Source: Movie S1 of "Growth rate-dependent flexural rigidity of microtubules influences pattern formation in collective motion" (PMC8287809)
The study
The authors work in vitro, without cells, with microtubules polymerized from purified pig brain tubulin. They measure the bending stiffness (flexural rigidity) of single filaments from image sequences, and test whether the conditions of polymerization, in particular tubulin concentration and growth rate, matter for it.

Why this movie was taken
It is an example recording for the lowest concentration tested, 20 µM tubulin; companion movies use 30, 50 and 100 µM. The microtubule was elongated from a biotinylated, Alexa Fluor 488-labelled seed, stabilized with paclitaxel, and tethered at one end to a gold-striped substrate through biotin-streptavidin. Its right segment (orange red) is not attached. Epifluorescence, 100x objective, single panel; no motors or flow are described for this assay. The paper does not explain the green background of this movie. Images were taken at 2.5 frames per second, playback is stated as 15x real time, and the printed clock runs from 00:00 to 01:00 (read as min:s); the file has 241 frames, more than that rate gives for one minute. Scale bar 5 µm.

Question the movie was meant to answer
How do the shape and position of the unattached segment behave over time, and by how much along its length?

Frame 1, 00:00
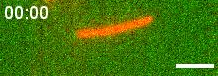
The microtubule here is a cantilever: a hollow tube, about 25 nm wide, of αβ-tubulin dimers stacked into laterally bonded protofilaments. Biotin on its seed binds streptavidin on the patterned substrate and holds one end, while the segment elongated from 20 µM tubulin is free in solution. Paclitaxel stabilizes the lattice, so length should stay nearly constant and only shape should vary. With no motors or flow described, the expected drive is thermal: water molecules bombard the filament, and its elasticity and viscous drag oppose and slow the bending. The experiment reads stiffness from how strongly each point fluctuates, with excursions expected to grow toward the free tip. Microtubule persistence lengths of 1-5 mm are reported (PMC8866476); at 1 mm, a 10 µm cantilever's tip should wander by roughly half a micrometre, and by less if the lattice is stiffer.

The free segment now spans about 10 µm and bends smoothly along its length, its direction turning by roughly 15° toward the tip without a kink. Its apparent width is optical blur, and the labelled seed cannot be distinguished from the background in this single frame, so I take the left end as the clamped side from the description. One frame cannot tell a momentary thermal bend from a permanent curve built into the lattice; a tilted clamp would tilt the segment but not bend it.

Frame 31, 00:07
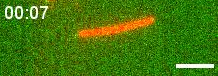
The microtubule is fluctuating about a mean shape, as expected of an elastic cantilever in a thermal bath. Its free tip swings up and down many times, often reversing from one image to the next. At 00:03 it drops about 0.6 µm and springs straight back within two images; later it dips again at 00:05, rises to a high point at 00:06, and falls almost 0.5 µm below its mean early in 00:07 before recovering. In all the tip spans about 0.9 µm. The base moves sideways by only about 0.05 µm, so the excursion grows toward the tip, consistent with a clamp at the left.

The irregular reversals argue against steady flow or drift as the main cause. For the 1 mm persistence length assumed earlier, drag should let a bend this long relax in roughly half a second, so positions a second or more apart should be nearly independent.

The same gentle upward curvature returns in every frame, so part of it is probably intrinsic to the lattice. Length stays near 10 µm, consistent with paclitaxel stabilization. Base and tip together lie about 0.2 µm farther along the filament axis than at the start, a slight drift and not growth.

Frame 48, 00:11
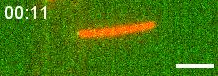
The microtubule keeps bending thermally about its clamp, and this interval contains its largest swings so far. The free tip rises late in 00:07 and then falls about 0.9 µm from one image to the next, climbs as far again to its highest point here later in 00:08, and drops about 0.75 µm at once. A smaller rise follows at 00:10 before the tip sinks to its lowest point late in 00:11, about 0.55 µm of that in the last step. The base barely moves, and just short of mid-length the filament shifts only about 0.2 µm between the first and last frames, a little over a quarter of the tip's shift. That steep rise toward the tip is close to what the lowest bending mode of a clamped rod predicts. A pivoting tether would give over 40% of the tip's shift there, so the biotin-streptavidin hold appears nearly rigid.

The segment straightens as the tip drops but keeps a slight curve, again suggesting some built-in curvature. Length remains about 10 µm.

Tip positions scatter by under 0.3 µm, below the half micrometre estimated for a 1 mm persistence length. The filament may be stiffer than that, though smoothing by the exposure time could also lower the scatter.

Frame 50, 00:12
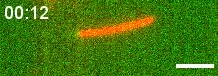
The microtubule springs back from its low bend: the free tip rises about 0.6 µm in under a second, undoing most of the fall just before. It climbs about 0.35 µm and then 0.25 µm, while the visible base stays in place. So large a reversal within roughly one estimated relaxation time fits a thermally driven elastic rod: once displaced, the strained lattice pulls the filament back toward its mean shape against drag, as water molecules keep kicking it. Steady flow would not reverse this way.

The middle rises only about 0.2 µm, roughly a third of the tip's shift and close to the lowest bending mode of a clamped rod. The segment nearest the base does seem to tilt a few degrees, so my "rigid" tether may be too strong: slight give at the biotin-streptavidin hold, or bending in an unseen stretch beyond the true clamp, remains possible.

The gentle curve deepens again, and length remains about 10 µm within blur.

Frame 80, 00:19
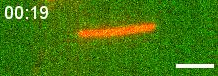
The microtubule keeps exploring thermal bends and now makes its widest excursions so far. Its free tip jumps to its highest position yet at 00:13, sinks about 1 µm by 00:15, and then reverses every few images, with peaks at 00:16, 00:17 and 00:18. From the last peak it drops about 1.2 µm to its lowest position seen, late in 00:19, more than half of that in the final step. The fall flattens the segment, leaving a slight upward curve. Repeated reversals about a mean still favour Brownian forcing over flow, and paclitaxel-stabilized length stays near 10 µm.

The tip now spans about 1.5 µm, yet its positions still scatter by only about 0.3 µm. That keeps the filament on the stiff side of my first estimate, since a 1 mm persistence length would give nearly twice that scatter.

The base stays within about 0.1 µm, and in the final drop a point about 40% along falls roughly 0.35 µm, just under 30% of the tip's shift. That is slightly more than a perfect clamp at the visible base predicts, about a quarter, but far from a free pivot. A little compliance at the attachment, or a short unseen free stretch behind the visible base, is possible and would make the lattice seem slightly too flexible.

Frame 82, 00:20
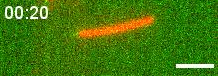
The microtubule springs back from its lowest bend: the free tip rises about 0.9 µm in under a second, regaining roughly three-quarters of the preceding 1.2 µm fall. It climbs in two nearly equal steps of about 0.45 µm. Pure overdamped recovery would make the second step smaller as strain is released, so an upward thermal kick probably added to the elastic recoil, though two steps cannot separate them. The tip also draws about 0.2 µm toward the base, roughly what the steeper tilt of a filament of constant length would give, so this is no sign of depolymerization.

The visible base stays within about 0.1 µm, and a point 40% along rises just over 0.25 µm, about 30% of the tip's shift. The basal part tilts by only about 2° while the turning along the segment grows from about 8° to 12°, so the outer lattice does most of the bending. This fits a clamped rod with at most slight give at the biotin-streptavidin hold, and the return of the curve again suggests that it belongs to the mean shape.

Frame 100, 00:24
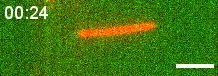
The microtubule keeps fluctuating thermally, at first modestly and then in its largest swing so far. Its free tip rises about 0.5 µm by 00:21, falls about 0.7 µm in one step near 00:22, stays low for a few images, and climbs about 0.9 µm to a peak at 00:24. It then drops nearly 1.3 µm over three images, in under a clock second, ending near its earlier low. Elastic recovery explains only the first part of that fall: an overdamped rod cannot coast past its mean shape, so fresh thermal kicks must have carried it beyond.

This time the segment mostly unbends, from a clear upward curve to the straightest shape so far, its turning reduced to about 6°. A point about 40% along falls about 0.35 µm, slightly over a quarter of the tip's shift, as for the lowest mode of a clamped rod; a free pivot would give over 40%. Any give at the attachment must therefore be small.

The tip also moves about 0.2 µm outward, as straightening at constant length requires, rather than growing. Tip scatter stays near 0.3 µm, again pointing to a persistence length above 1 mm.

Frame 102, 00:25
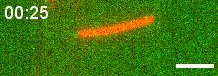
The microtubule rebounds from its low bend, but thermal kicks, not elastic recoil alone, must shape this return. The free tip rises about 0.2 µm, then about 0.6 µm, regaining roughly two-thirds of the 1.3 µm fall. An overdamped rod recovering on its own should slow as its strain relaxes, so the larger second step suggests an upward thermal push, taking the tip slightly past its mean position.

The nearly straight segment curves upward again, mainly by its outer half turning, while the visible base stays in place. A point about 40% along rises about 0.2 µm, a little over a fifth of the tip's shift. Within measurement error this fits a clamped rod's lowest mode and again argues against free pivoting at the biotin-streptavidin hold. The tip's 0.2 µm retreat toward the base fits stronger bending at constant length, without depolymerization.

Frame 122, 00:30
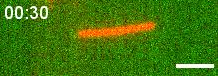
The microtubule keeps swinging quickly between raised and lowered bends, as a thermally driven rod should. After 00:25 its free tip reverses nearly every image or two, rising at 00:26 and falling about 0.55 µm at 00:27, then leaps to one of its highest positions at 00:28, loses 0.7 µm in the next image and regains most of it. From 00:29 it descends about 1.1 µm over five images to 00:30, ending close to its 00:24 low. Elastic recoil can account for the fall toward the mean, but thermal kicks must have carried the tip well below it.

The rapid jumps fit relaxation within about half a second or less, so the filament keeps little memory of its shape from one image to the next. A run of several steps in one direction, as at the end, is within what chance produces and needs no extra drag or flow.

The visible base stays in place, while in the final descent a point about 40% along falls about 0.35 µm, some 30% of the tip's shift. That stays close to a clamped rod, with at most slight give near the tether. The tip's outward shift fits flattening at constant length, not growth.

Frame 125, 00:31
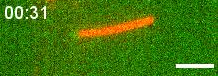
The microtubule recoils upward from its low position in a jerky, uneven way, as elastic recovery mixed with random thermal kicks would give. Its free tip jumps nearly 0.5 µm, slips back by about 0.2 µm, then rises almost 0.5 µm again. In under a second it regains about 0.75 µm of the 1.1 µm just lost and ends slightly above its mean position. So quick a reversal leaves no reason to invoke unusual drag or a transient flow for the preceding descent.

A point about 40% along rises about 0.2 µm, roughly 30% of the tip's net shift, while the visible base stays in place. In the first jump that share is slightly larger, but the difference is within measurement error. This is close to a clamped rod and well short of a free pivot.

The tip's 0.15-0.2 µm retreat fits steeper bending at nearly constant length.

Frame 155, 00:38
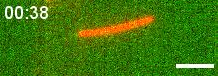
The microtubule still bends thermally, with fast swings throughout and a stretch in which raised bends are more common. Its free tip peaks within 00:31 and loses 0.7 µm in the next image, spends much of 00:32 to 00:34 below its mean, then rises above it repeatedly from 00:34 on, with peaks at 00:35, 00:36 and 00:37. The raised stretch is not steady: the tip falls about 0.8 µm in one image at 00:35 and regains 0.6 µm in the next, falls again at 00:36, and drops over 0.7 µm in one image at 00:37 before settling slightly above its mean. No steady drive is needed for this: kicks lift the filament, and elasticity and further kicks lower it. A few high positions close together are within chance for a filament that relaxes between images.

The segment flattens at its lowest points, yet has never bowed downward. That strengthens the case for built-in lattice curvature, so stiffness should be read from deviations about this curved mean.

The visible base stays within about 0.1 µm, while a point about 40% along moves about 0.2-0.3 µm in the largest swings, roughly 30-35% of the tip's shift. Slight give near the tether therefore remains possible. Retreats of the tip when raised fit steeper bending at constant length.

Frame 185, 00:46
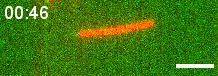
The microtubule makes its highest excursions yet, in a series of fast thermal swings. Its free tip drops about 0.6 µm at 00:39, rises by 00:40 and falls back early in 00:41. It then jumps about 0.45 µm and more, stays strongly raised for three images and reaches its highest position so far at 00:42. From there it falls over 0.9 µm in a single image, the largest such step so far, returns almost as high within the same second, drops below its mean by 00:43, peaks once more at 00:44 and falls about 1 µm by 00:46. Each climb away from the mean needs upward thermal kicks; elasticity then helps the fall. Such fast reversals show no slow relaxation, although the frame-rate mismatch leaves all absolute times uncertain.

The visible base stays put, and a point about 40% along moves about 0.3 µm in the largest swings, close to 30% of the tip's shift. That is nearer to a clamp than to a free pivot, with slight give near the tether still possible. The upward curve persists even at the lowest positions, consistent with intrinsic curvature, and the tip's retreat when raised fits steeper tilt at constant length.

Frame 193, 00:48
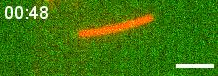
The microtubule keeps fluctuating thermally, now as a small jittery excursion followed by a fast upward swing. Its free tip rises unevenly by about 0.3 µm into early 00:47 and sinks back to slightly below its starting position within that second. It then jumps about 0.7 µm by 00:48, in well under a second. The return could be elastic recoil helped by chance kicks. The final jump starts from a low bend, so elasticity and an upward thermal push probably act together. Such rapid reversals fit the half-second relaxation I first estimated, or a shorter one, and again speak against a steady drive.

The visible base stays in place, while a point about 40% along rises about 0.2 µm, a little over a quarter of the tip's net shift. That is close to a clamped rod's lowest mode and much like the preceding swings, so little or no give at the biotin-streptavidin tether is needed.

The upward curve never disappears, again consistent with intrinsic lattice curvature. The tip's 0.1 µm retreat fits steeper tilt at constant, paclitaxel-stabilized length.

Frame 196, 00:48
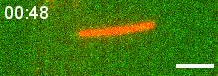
The microtubule gives back its last upward swing within the same second, first pausing and then falling. Its free tip holds its height, then drops about 0.5 µm and another 0.4 µm, ending some 0.2-0.3 µm below where that swing began. The strained lattice would start an overdamped rod falling at once, so thermal kicks probably balanced the recoil during the pause. They probably also helped carry the tip low, since the fall hardly slows.

The visible base stays in place, while a point just over 40% along falls about 0.25-0.3 µm, a little over a quarter of the tip's shift. Two successive fast swings now match a clamped rod within error, so the case for give at the biotin-streptavidin tether weakens again. The segment flattens but keeps a slight upward curve, again consistent with intrinsic curvature. The tip's 0.15-0.2 µm outward shift is what flattening at constant length requires, not growth.

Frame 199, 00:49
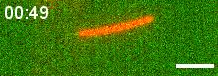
The microtubule swings back up from its low bend, again after a brief hold. Its free tip barely moves at first, then rises about 0.3 µm and another 0.5 µm, regaining most of the 0.9 µm just lost. Elastic recoil alone would move an overdamped rod fastest at the start, when strain is largest, so downward kicks probably offset the recoil briefly and upward kicks then strengthened it. The hold at a low bend mirrors the one at a high bend moments earlier, which suits random forcing rather than flow in one direction.

The visible base stays in place, a point about 40% along rises just under 0.25 µm, about 30% of the tip's shift, and the basal part tilts by only a degree or so. That is nearly the same share as in the last two swings: slightly above a perfect clamp and well below a free pivot, so slight give at the biotin-streptavidin tether is possible but small. The upward curve deepens, and the tip's roughly 0.2 µm retreat fits steeper bending at constant length.

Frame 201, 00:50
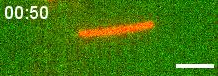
The microtubule falls back from its raised bend, slowly in the first image and then abruptly. The free tip sinks only about 0.1 µm at first and then drops nearly 0.7 µm in a fraction of a second, which flattens the segment to a slight upward curve. The drop starts from only a moderate bend and ends about 0.5 µm below the mean position, so elastic recoil can have supplied only its first part and downward thermal kicks the rest.

The visible base stays in place, and a point about 40% along falls with the tip, by just over 0.2 µm in all, close to 30% of the tip's shift. Middle and tip move together, as when the lowest bending mode dominates, and the share again lies slightly above a perfect clamp and well below a free pivot. A single swing is close to the measurement error, so judging the biotin-streptavidin tether needs fluctuations averaged over many positions. Length is unchanged within blur.

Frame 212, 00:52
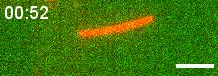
The microtubule stays mostly below its mean bend and then climbs out of it, in two upward swings split by a sharp setback, as random kicks on an elastic rod would produce. Its free tip jitters by about 0.3 µm near its low position, rises about 0.55 µm into 00:51 in unequal steps, loses nearly all of that in one step during 00:51, then climbs about 0.9 µm to a moderate upward bend by 00:52. Elastic recoil could aid most of each rise, because the tip starts well below its mean; only the end of the last step, which gains about 0.45 µm at once, clearly needs an upward thermal push. Ten successive positions below the mean are within chance, and the reversals in under two clock seconds (about four seconds at the stated camera rate) again fit rapid relaxation and no steady drive.

The visible base stays in place, while a point about 40% along gains only about 0.2 µm, against about 0.75 µm at the tip. The outer half therefore does most of the turning and the upward curve returns. This resembles a clamped rod, but one swing cannot settle the tether's compliance. Length is unchanged within blur.

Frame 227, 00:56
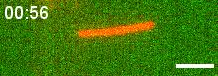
The microtubule drops back from its upward bend, has a fairly quiet spell, and then makes one more quick rise and fall. Its free tip falls nearly 0.5 µm at once by 00:53 and then stays within about 0.2 µm of a level slightly below its mean until 00:55. There it jumps about 0.5 µm in one image and sinks almost 0.9 µm over the next four, to a low bend late in 00:56. The first fall fits elastic recoil with a kick beyond the mean. The quiet stretch lies near the mean shape, where little net elastic force pulls the tip either way. Thermal kicks never stop, so so little movement is probably chance; it does not imply a stiffer lattice. The last descent starts as elastic recoil, but its second half, below the mean, needs downward thermal kicks.

The visible base stays in place, while a point about 40% along falls about 0.25 µm in that descent, a little under 30% of the tip's shift, close to a clamped rod. The slight upward curve persists, supporting intrinsic curvature, and the tip's 0.1 µm outward shift fits flattening at constant length.

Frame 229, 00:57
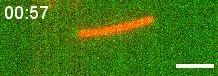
The microtubule springs back up from its quick downward bend and then nearly stops. Its free tip rises about 0.65 µm in one step and then stays within measurement error. The tip ends roughly 0.2 µm above its recent quiet level, so elastic recoil probably supplied most of the rise and an upward thermal kick the rest. Little net elastic force acts near the mean shape, so a brief hold there needs no special cause.

So fast a return fits the half-second relaxation estimated at the start. It also means that neighbouring frames are spaced about as far apart as one relaxation, so earlier notes read too much into single pauses and accelerations as separate pushes.

The visible base stays in place, and a point just over 40% along rises about 0.2 µm, nearly a third of the tip's shift, leaving the tether's compliance unsettled. The upward curve deepens smoothly toward the tip, and length is unchanged within blur.

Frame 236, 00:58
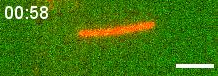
The microtubule resumes jittering after its brief hold, and its thermal bends carry it lower overall. The free tip slips about 0.15 µm, rises 0.35 µm, then drops about 0.7 µm by early 00:58, most of it in one image. It rises another 0.35 µm and falls about 0.5 µm, ending roughly 0.7 µm below its start. The main drop begins above the mean position, so elastic recoil probably aided it, but the tip ends below the mean, which needs downward kicks as well.

A typical step between successive images is only slightly larger than the overall 0.3 µm scatter of the tip; fully independent positions would step by about 1.4 times the scatter. Neighbouring positions are therefore weakly correlated, as a relaxation time a little shorter than the frame spacing would give.

The visible base stays in place, while a point about 40% along falls about 0.2 µm, a little over a quarter of the tip's net shift. That is close to a clamped rod and does not look pivot-like. The segment flattens yet keeps its slight upward curve, again consistent with intrinsic curvature, and its length is unchanged within blur.

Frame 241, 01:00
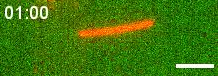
The microtubule ends the movie as it began, fluctuating as a thermally bent cantilever. Its free tip jumps about 0.75 µm, holds within roughly 0.15 µm through most of 00:59, drops about 0.55 µm, then recovers slightly, ending about 0.25 µm above its start. The jump begins from a low bend, so elastic recoil probably joined an upward kick. The hold spans a few frames near the mean position and needs no special cause.

A point about 40% along rises only about 0.15 µm in the jump, roughly a fifth of the tip's shift, and falls back with the tip afterwards, so middle and tip move together as in the lowest mode of a clamped rod.

Over the minute, excursions grew from about 0.1 µm at the visible base to about 0.5 µm at 40% of the length and 1.5 µm at the tip, where positions scatter by 0.3 µm. The point at 40% moved on average by 0.29 of the tip's shift, against about 0.24 for a perfect clamp and over 0.4 for a free pivot, so any give at the biotin-streptavidin tether is small. Constant length within blur fits paclitaxel stabilization. The upward curve never reversed and turned the segment by about 12° on average, six times the spread of that angle, so it probably belongs to the lattice; a tilted clamp would tilt the segment, not curve it.

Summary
The microtubule, a paclitaxel-stabilized tube of αβ-tubulin held at one end, behaved as an elastic cantilever in a thermal bath. Water molecules probably drove the motion, the lattice pulled the filament back toward a mean shape, and drag slowed it. The free tip swung quickly throughout, often reversing from one image to the next: it spanned about 0.9 µm by 00:07, fell 0.9 µm in a single image around 00:08, reached its lowest position at 00:19 after a 1.2 µm fall, dropped nearly 1.3 µm at 00:24 and 1.1 µm between 00:29 and 00:30, and reached its highest position at 00:42. Quieter stretches, such as 00:53 to 00:55, and runs of high or low positions are within chance. Irregular reversals argue against steady flow as the main drive. The segment flattened at its low positions but kept its upward curve in every frame. Length stayed near 10 µm; the apparent loss of about 0.15 µm follows the slow fading of the image, so nothing indicates growth or shortening.

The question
The unattached segment fluctuates irregularly about a gently upward-curved mean, and its excursions grow steeply along its length. Positions scatter (standard deviation) by about 0.02 µm at the visible base, 0.05 µm at 2.6 µm, 0.12 µm at 5 µm, 0.18 µm at 6.6 µm and 0.30 µm near the tip, whose full range is about 1.5 µm. This is close to the growth with the cube root of length squared out, that is variance rising as length cubed, expected of a clamped thermal rod, and corresponds to an apparent persistence length of about 3 mm, within the 1-5 mm reported for microtubules (PMC8866476); exposure blur could make it look stiffer than it is. The frames at 00:42 (raised, curved) and 00:19 (lowered, flatter) show the contrast. One filament cannot show whether tubulin concentration matters, although the single filament of the 30 µM movie scatters more, about 0.5 µm over a shorter 8 µm.

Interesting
1. *Persistent curvature.* The segment turned by about 12° on average, with a spread of only 2°, and never bowed the other way. The curve may be built into the lattice, through defects or changes in protofilament number; a weak steady force cannot be excluded, but a tilted clamp would tilt the segment without curving it. Confident that the mean shape is curved, unsure why. Test: compare many filaments and examine lattices by cryo-electron microscopy.

2. *Slight give at the tether.* A point 40% along moved by 0.29 of the tip's shift, similar from swing to swing, against about 0.24 for a perfect clamp at the visible base and 0.43 for a free pivot. The hold may rotate by under a degree, or the true clamp may lie up to about half a micrometre behind the visible base, where averaging all frames shows a faint patch of Alexa Fluor 488 signal, probably the seed. Moderate confidence that the effect is small. Test: image the seed with longer exposure, and vary biotin density.

3. *Relaxation shorter than the frame spacing.* Neighbouring tip positions are weakly correlated (about 0.27) and those two images apart are not, so bends relax in roughly 0.2-0.3 s, depending on whether clock or stated frame rate is right. Free-solution drag on a filament of this stiffness predicts about 0.2 s, so no unusual friction is needed. The longer 100 µM filament keeps its memory for several images, as expected. Test: image faster with short exposures, across segment lengths and heights.

